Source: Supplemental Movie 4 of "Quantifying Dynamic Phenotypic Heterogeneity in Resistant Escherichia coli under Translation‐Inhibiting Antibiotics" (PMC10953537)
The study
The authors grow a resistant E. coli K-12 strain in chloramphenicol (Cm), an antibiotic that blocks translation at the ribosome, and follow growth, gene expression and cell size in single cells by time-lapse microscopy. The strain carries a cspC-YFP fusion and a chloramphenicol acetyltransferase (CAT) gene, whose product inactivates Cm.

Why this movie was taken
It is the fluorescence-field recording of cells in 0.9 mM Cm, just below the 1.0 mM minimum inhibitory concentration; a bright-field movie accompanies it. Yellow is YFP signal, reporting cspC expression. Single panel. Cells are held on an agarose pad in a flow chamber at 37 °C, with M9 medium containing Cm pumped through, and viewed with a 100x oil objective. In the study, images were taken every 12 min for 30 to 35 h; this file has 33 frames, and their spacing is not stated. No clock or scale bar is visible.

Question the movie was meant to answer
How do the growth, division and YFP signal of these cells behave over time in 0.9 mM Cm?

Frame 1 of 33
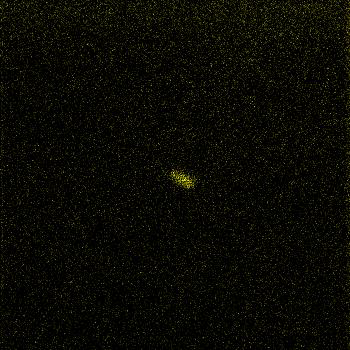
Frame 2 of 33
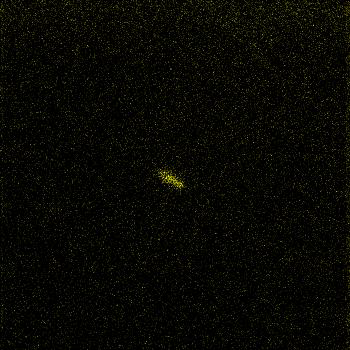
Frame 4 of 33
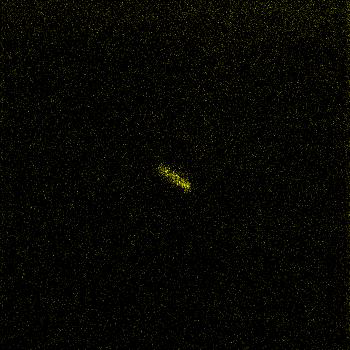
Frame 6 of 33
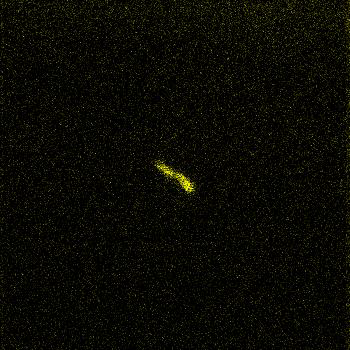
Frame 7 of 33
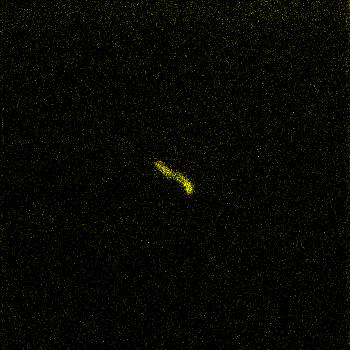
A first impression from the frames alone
A resistant cell grows and divides once, then its lineage arrests in the same drug. Seen: one rod lengthens over frames 1-7, hinges and splits around frames 6-8, and the pair's end-to-end span then stays flat to frame 33. My notes, using the paired bright-field movie, place the last daughter growth near frame 13. Established: CAT must be translated to protect translation, so growth and arrest can both be stable states near the MIC. Inference: this may be a rare late switch from growth to dormancy, not a cell dormant from the start. Late arrival of full drug, gradual CAT decline and light damage remain open. Another cell at the same nominal dose formed a colony, so the dose alone does not decide the outcome.

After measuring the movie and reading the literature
“Dormant” bacterium first grew and divided once
In the one lineage filmed (1 of 1), a drug-resistant bacterium presented as staying dormant first grew to about 2.6 times its starting length and divided once, and then both of its daughters stopped growing for the rest of the movie.

What could not be tested comes first. There is one lineage, no CAT reporter, no mark of drug arrival, no drug-free or light-dose control, and no washout of this pair. The arrest is seen; its cause is not tested.

The authors offer this lineage as dormant: the text says the cells stayed non-growing for about 30 h. The pixels say otherwise. In the paired bright-field movie, one rod lengthens from 26 to 50 px by frame 7, divides, and its two daughters lengthen to about 32 and 37 px by frames 12-13. Summed length rises 2.6-fold, then stays flat through frame 30. Fluorescence area agrees and shows no growth through frame 33. So the observation is confirmed for 1 of 1 lineage and 2 of 2 daughters.

The first reader's 'rare late switch' is not established. Relative growth falls from the first frames (0.14, 0.076, 0.037 per frame). A linear rise that stops near frame 11 fits better than a gradual decline, but focus changes early on. Rarity cannot be judged from one lineage.

The other 0.9 mM field grew into a colony (1 of 2 fields arrested). Background brightness in the two bright-field movies changes together frame by frame (r = 0.96-0.98; shifted controls below 0.33), and the Methods say positions were imaged in parallel. This suggests one run, with shared pump timing and light schedule. Fluorescence background, stage jitter and residual matching did not confirm it. The colony itself slows after frame 12 and nearly stops expanding by frames 25-30 (0.016 per frame). Worsening conditions may therefore set the timing, with lineage or position deciding the outcome.

The best-supported account, inferred, is that a cell from drug-free pre-culture (no chloramphenicol is mentioned) grew briefly in drug, could not maintain enough CAT and fell below a growth threshold. Late drug build-up and uneven delivery under the pad remain open. YFP reads higher in frames 31-33, unexplained, so complete dormancy is not shown. Revival was shown for another cell (Fig. S2).

The kind is known. In tetracycline-resistant E. coli, slow 'moribund' cells later recover or arrest; after cat deletion under chloramphenicol, 163 of 260 deleted lineages halted after declining growth. The probable founding paper on growth bistability was not readable. The source tabulates short-to-long cycle switching, but I found no report of this lineage's opening growth in the passages read.

What remains is a correction: this 'keep dormant' example grew and divided once before both sisters arrested. Many sister pairs with a CAT reporter would test whether arrest is inherited.

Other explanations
(1) Outgrowth after inoculation until intracellular Cm builds up: drug reaches cells on an agarose pad with no time zero given, and S1 also slows after about frame 12. Likely sets part of the timing (about 50%, not exclusive of the main reading); as sole cause, with position-dependent drug delivery, about 20%. Against sole cause: opposite outcomes in 2 fields that appear to share a run. 
(2) Light damage: about 7%. S1 on the apparently same clock kept growing, and YFP after arrest did not fall steadily. Per-position exposure is undocumented; no light control. 
(3) Artefact, drift, focus or frozen frames: below 3% for the arrest itself. Two channels agree, stage jumps continue, no frames repeat (smallest inter-frame difference 4.2-8.6). 
(4) Death instead of dormancy: cannot be excluded for this pair. Intact outline and kept YFP argue against lysis; Fig. S2 shows revival of a different cell. 
(5) Stochastic late switch out of settled growth: about 15%. Against: relative growth falls from the first frames and the stop comes by frame 11-13 of 30.

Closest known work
Nearest opened: PMC10988634 (passages): model plus reused microfluidic data in tetracycline-resistant E. coli; 'moribund' cells grow slowly after exposure, then recover or arrest, through growth-linked feedback. Same: delayed arrest of isogenic resistant cells. Differs: tetracycline and efflux instead of Cm and CAT. 
PMC9090333 (passages): cat deletion under chloramphenicol gives declining growth over 5-7 generations, then a halt in 62.7% of deleted lineages (163 of 260). Same: lineage arrest after continued growth in this drug. Differs: gene deleted, CAT measured. 
PMC10953537 (source, opened in part): same strain and bistability; calls this lineage dormant throughout. 
Deris et al. 2013 Science, probably the 'prior research' on growth bistability: PMC4059556 tried, not in the open collection; recalled only, and it may already show this sequence. 
PMC11835381 and PMC6122811: abstracts only. 
Left as new: only that this published 'keep dormant' example grew and divided once before arrest (1 lineage), in an intact CAT strain.

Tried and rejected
Fluorescence-background correlation between S2 and S4 (r = -0.01; changes r = -0.05), stage-jitter correlation (0.04, 0.13) and image-residual matching between S1 and S3 (1 of 30 frames) gave nothing; only lamp fluctuations, with shifted-lag controls, linked the movies. Gradual (Gompertz) decline fits worse than a linear rise then stop, but early focus changes limit this. The 0.8 mM movie S5 slows after about frame 8, but growth across frames 4-6 looks irregularly spaced, so it was not used as a timing control. YFP rise at frames 31-33 was noted but not claimed.

